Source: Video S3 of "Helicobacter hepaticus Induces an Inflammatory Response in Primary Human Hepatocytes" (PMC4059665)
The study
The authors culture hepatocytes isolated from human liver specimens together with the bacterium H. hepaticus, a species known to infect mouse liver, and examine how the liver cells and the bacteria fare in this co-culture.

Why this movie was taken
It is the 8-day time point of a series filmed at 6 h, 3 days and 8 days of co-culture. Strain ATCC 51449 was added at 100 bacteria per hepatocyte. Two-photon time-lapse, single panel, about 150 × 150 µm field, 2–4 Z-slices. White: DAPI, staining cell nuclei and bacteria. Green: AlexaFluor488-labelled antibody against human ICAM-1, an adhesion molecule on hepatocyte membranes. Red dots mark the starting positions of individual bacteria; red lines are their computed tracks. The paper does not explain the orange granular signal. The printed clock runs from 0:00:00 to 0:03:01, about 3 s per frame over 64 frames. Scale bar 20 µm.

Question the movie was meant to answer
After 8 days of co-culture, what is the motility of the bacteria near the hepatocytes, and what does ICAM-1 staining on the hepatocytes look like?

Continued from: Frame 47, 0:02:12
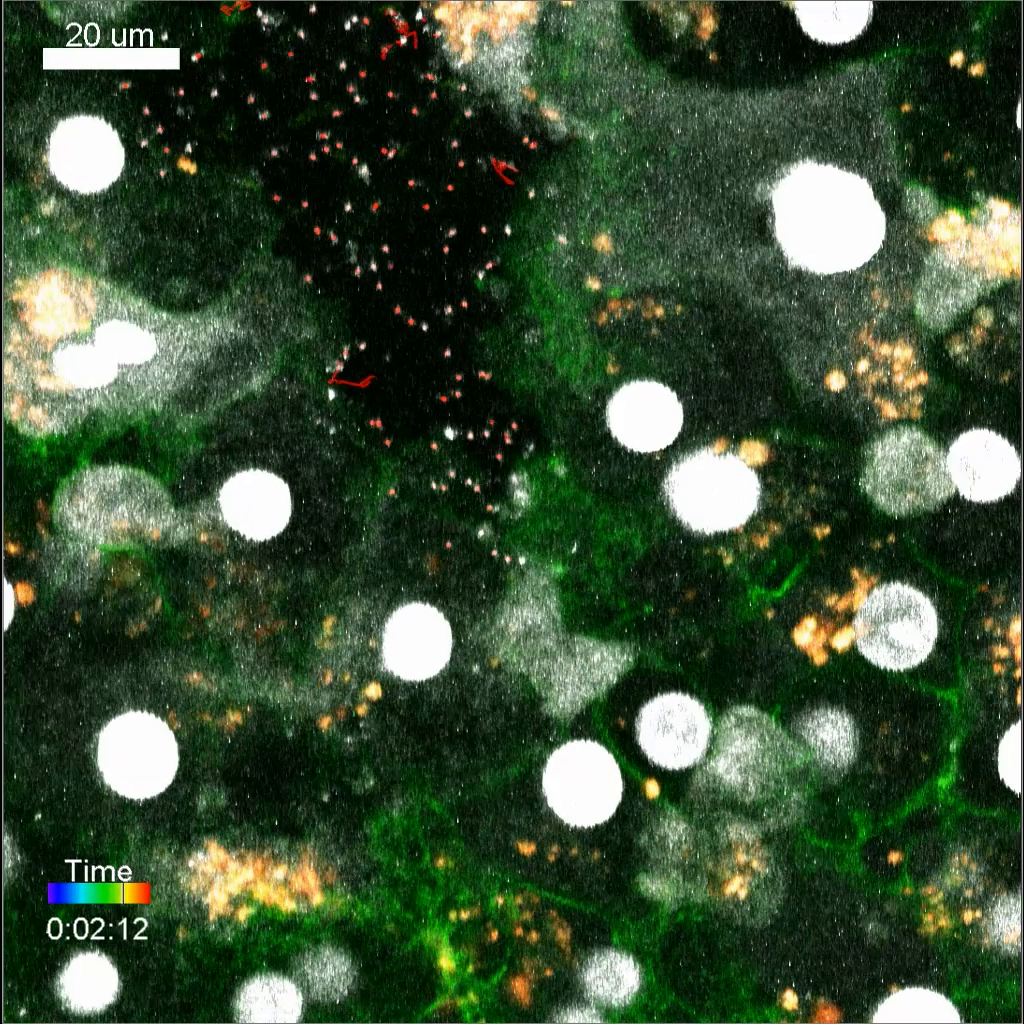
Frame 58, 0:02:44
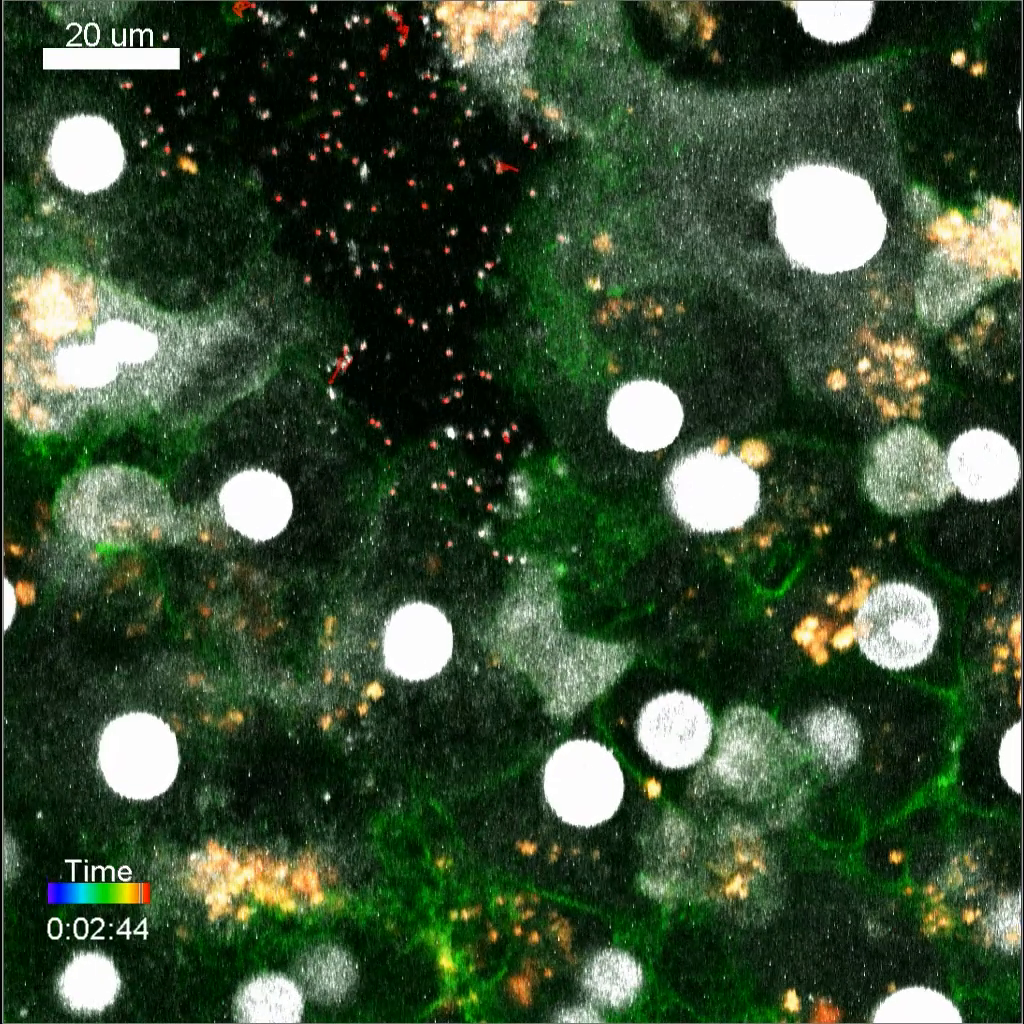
The *H. hepaticus* population is still immobile after 164 s, with about four in five DAPI specks in the gap within about a micrometre of their first positions. Many specks are also compact, little more than a micrometre long, whereas *H. hepaticus* spirals are 1.5–5 µm long [PMC3895553]. In other work, aging *Helicobacter* cultures round up into coccoid forms, so that may have happened by day 8. This is a guess, because cells seen end-on or short nucleoids could look the same.

The most mobile bacterium's excursion into the gap is no longer drawn; its recent path, about 5 µm long, runs from its former stopping place into the cluster of specks along the hepatocyte margin. The specks in that cluster keep shifting by about a micrometre between frames, so loose cells are held up there, but they are too close together to be sure which one is being followed. The first mover's path has shrunk to about 3 µm, again more like hindered diffusion than swimming.

The hepatocytes keep their granules and patchy ICAM-1 borders, with no visible response. The one dim nucleus stays dim beside unchanged neighbours, as expected of a nucleus out of focus.

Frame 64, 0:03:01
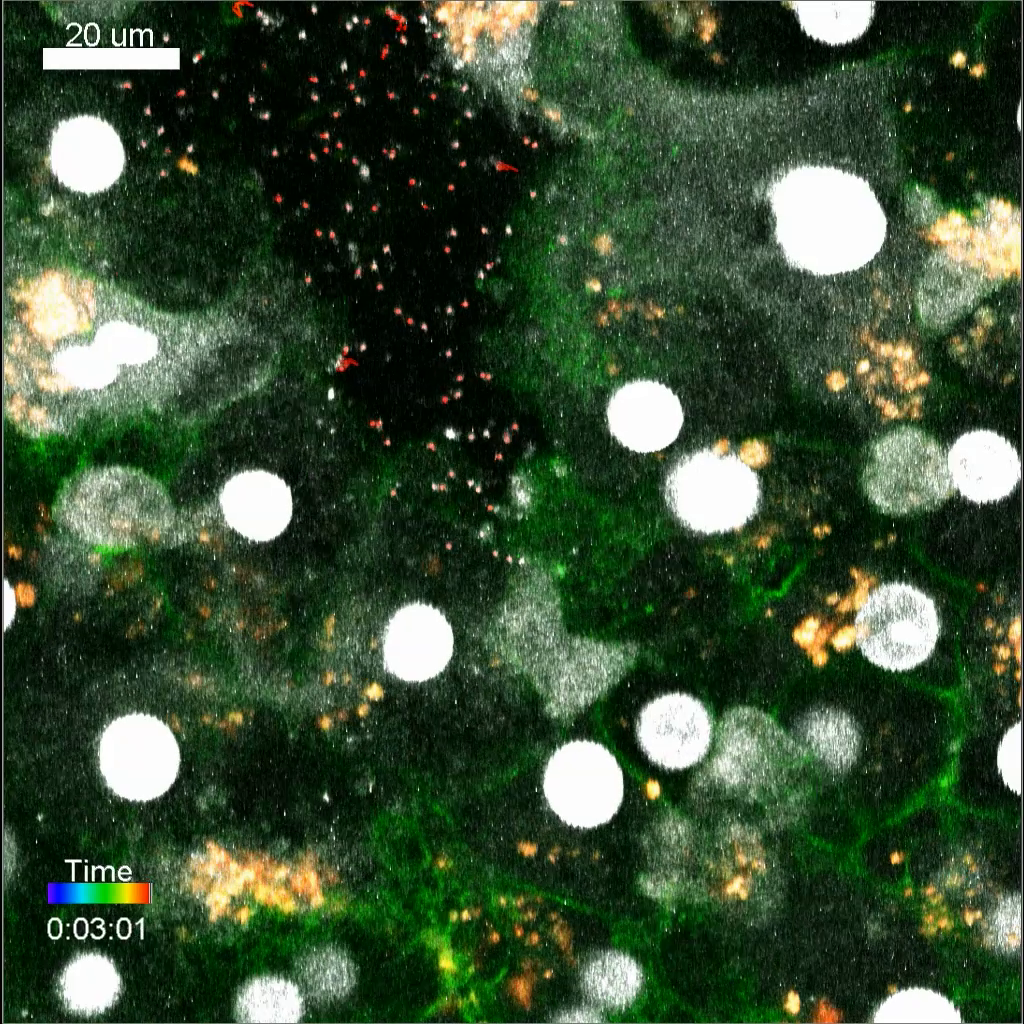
The *H. hepaticus* population ends the three minutes as it began: about four in five DAPI specks in the gap still sit within about a micrometre of their first positions, and no bacterium is seen to run across it. Lasting attachment of non-swimming cells is the simplest explanation. Stillness cannot separate living from dead bacteria, and fast swimmers could be missed at 3 s per frame.

The most mobile bacterium's recent path has shrunk to a tangle about 3 µm wide within the cluster at the hepatocyte margin. Its earlier stopping place is empty, and the bright bacterium next to it is the one that has been there, untracked, since the start. The bacterium therefore did leave that spot, although its identity within the cluster is uncertain. The first mover stays within about 3 µm, consistent with hindered diffusion.

The hepatocytes keep their nuclei and granules. ICAM-1 remains on some borders and in diffuse patches, so this eight-day culture still displays it, but whether the bacteria induced it needs uninfected cells for comparison.

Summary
In this eight-day co-culture, most visible *H. hepaticus* occupy a cell-free gap in a sheet of primary human hepatocytes. About 85–90% of the DAPI specks there are found within a micrometre of their first position through 0:01:12, and about 80% still at 0:03:01, against roughly 10% expected by chance. In the kymograph, two bacteria hold almost straight, unbroken lines throughout, making a shared pause unlikely. Attachment to substrate, debris or each other is the simplest explanation.

A few bacteria at the gap's margins wander, covering about 3–7 µm without crossing the gap. The most mobile travels in steps of about a micrometre per frame, rests at the hepatocyte edge from about 0:01:40 to 0:01:58, then moves into a cluster of jiggling specks. A DAPI speck at its track tip, and signal entering and leaving the kymograph line, show that this movement is real; only within the cluster is its identity uncertain. Drawn path segments disappear after roughly a minute, so the short tracks understate total travel.

The hepatocytes keep mostly round nuclei, granules and patchy ICAM-1, with sub-micrometre shifts and no visible response. One nucleus dims by about 40%, and one border brightens by about 15%, while neighbouring features hold steady; slow change of focus is the likeliest cause.

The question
The movie answers most of it. Motility is very low: most bacteria are stationary, and a small minority jiggle or wander locally. The study's other two movies show many more moving cells. Over about 6 s, 87% of specks are re-found within a micrometre at day 8, against 72% at both 6 h and day 3, although chance matches are commoner there (about 20% against 9%). Bright specks present in one frame only, as fast movers would be, are under 1% at day 8 but about 8% at 6 h and 13% at day 3, though those movies have longer frame intervals. Motility is therefore lower at day 8 in these single fields. The movie does not show whether stationary bacteria are alive or whether the wanderers swim weakly or diffuse.

ICAM-1 is present but uneven: thin lines on some hepatocyte borders, brighter patches at some junctions, and diffuse haze elsewhere, throughout. The day-3 movie shows similar border and patch staining, and the 6 h movie has no ICAM-1 stain. Induction by bacteria cannot be judged without uninfected hepatocytes.

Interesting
1. The four most obvious wanderers lie at the gap's margins. Hepatocyte edges might offer looser attachment, or nutrients that sustain weak motility. Confidence is low with so few cells. Faster imaging with mean-squared-displacement analysis, compared with killed or flagellum-deficient bacteria, would separate swimming from diffusion.

2. Bacteria appear more compact at day 8: unmarked DAPI specks have a median length of about 1.2 µm, against about 1.7 µm at 6 h and day 3. They could be coccoid, possibly dormant forms, as in aging *H. pylori* cultures, where coccoids can stay viable [PMC4879699]. Confidence is low, because motion, crowding and limited resolution could lengthen specks in the earlier movies. Electron microscopy, viability dyes and regrowth assays would test this.

3. ICAM-1 concentrates along selected borders and junctions. In polarised hepatic cells it is enriched at bile canalicular membranes, and inflammatory cytokines raise it most on basolateral membranes [PMC11006420]. The lines may mark surviving polarity and the haze basolateral surface, but this is a guess; antibody access or focal depth could contribute. Co-staining for MRP2 and ZO-1, with full Z-stacks and uninfected controls, would test it.

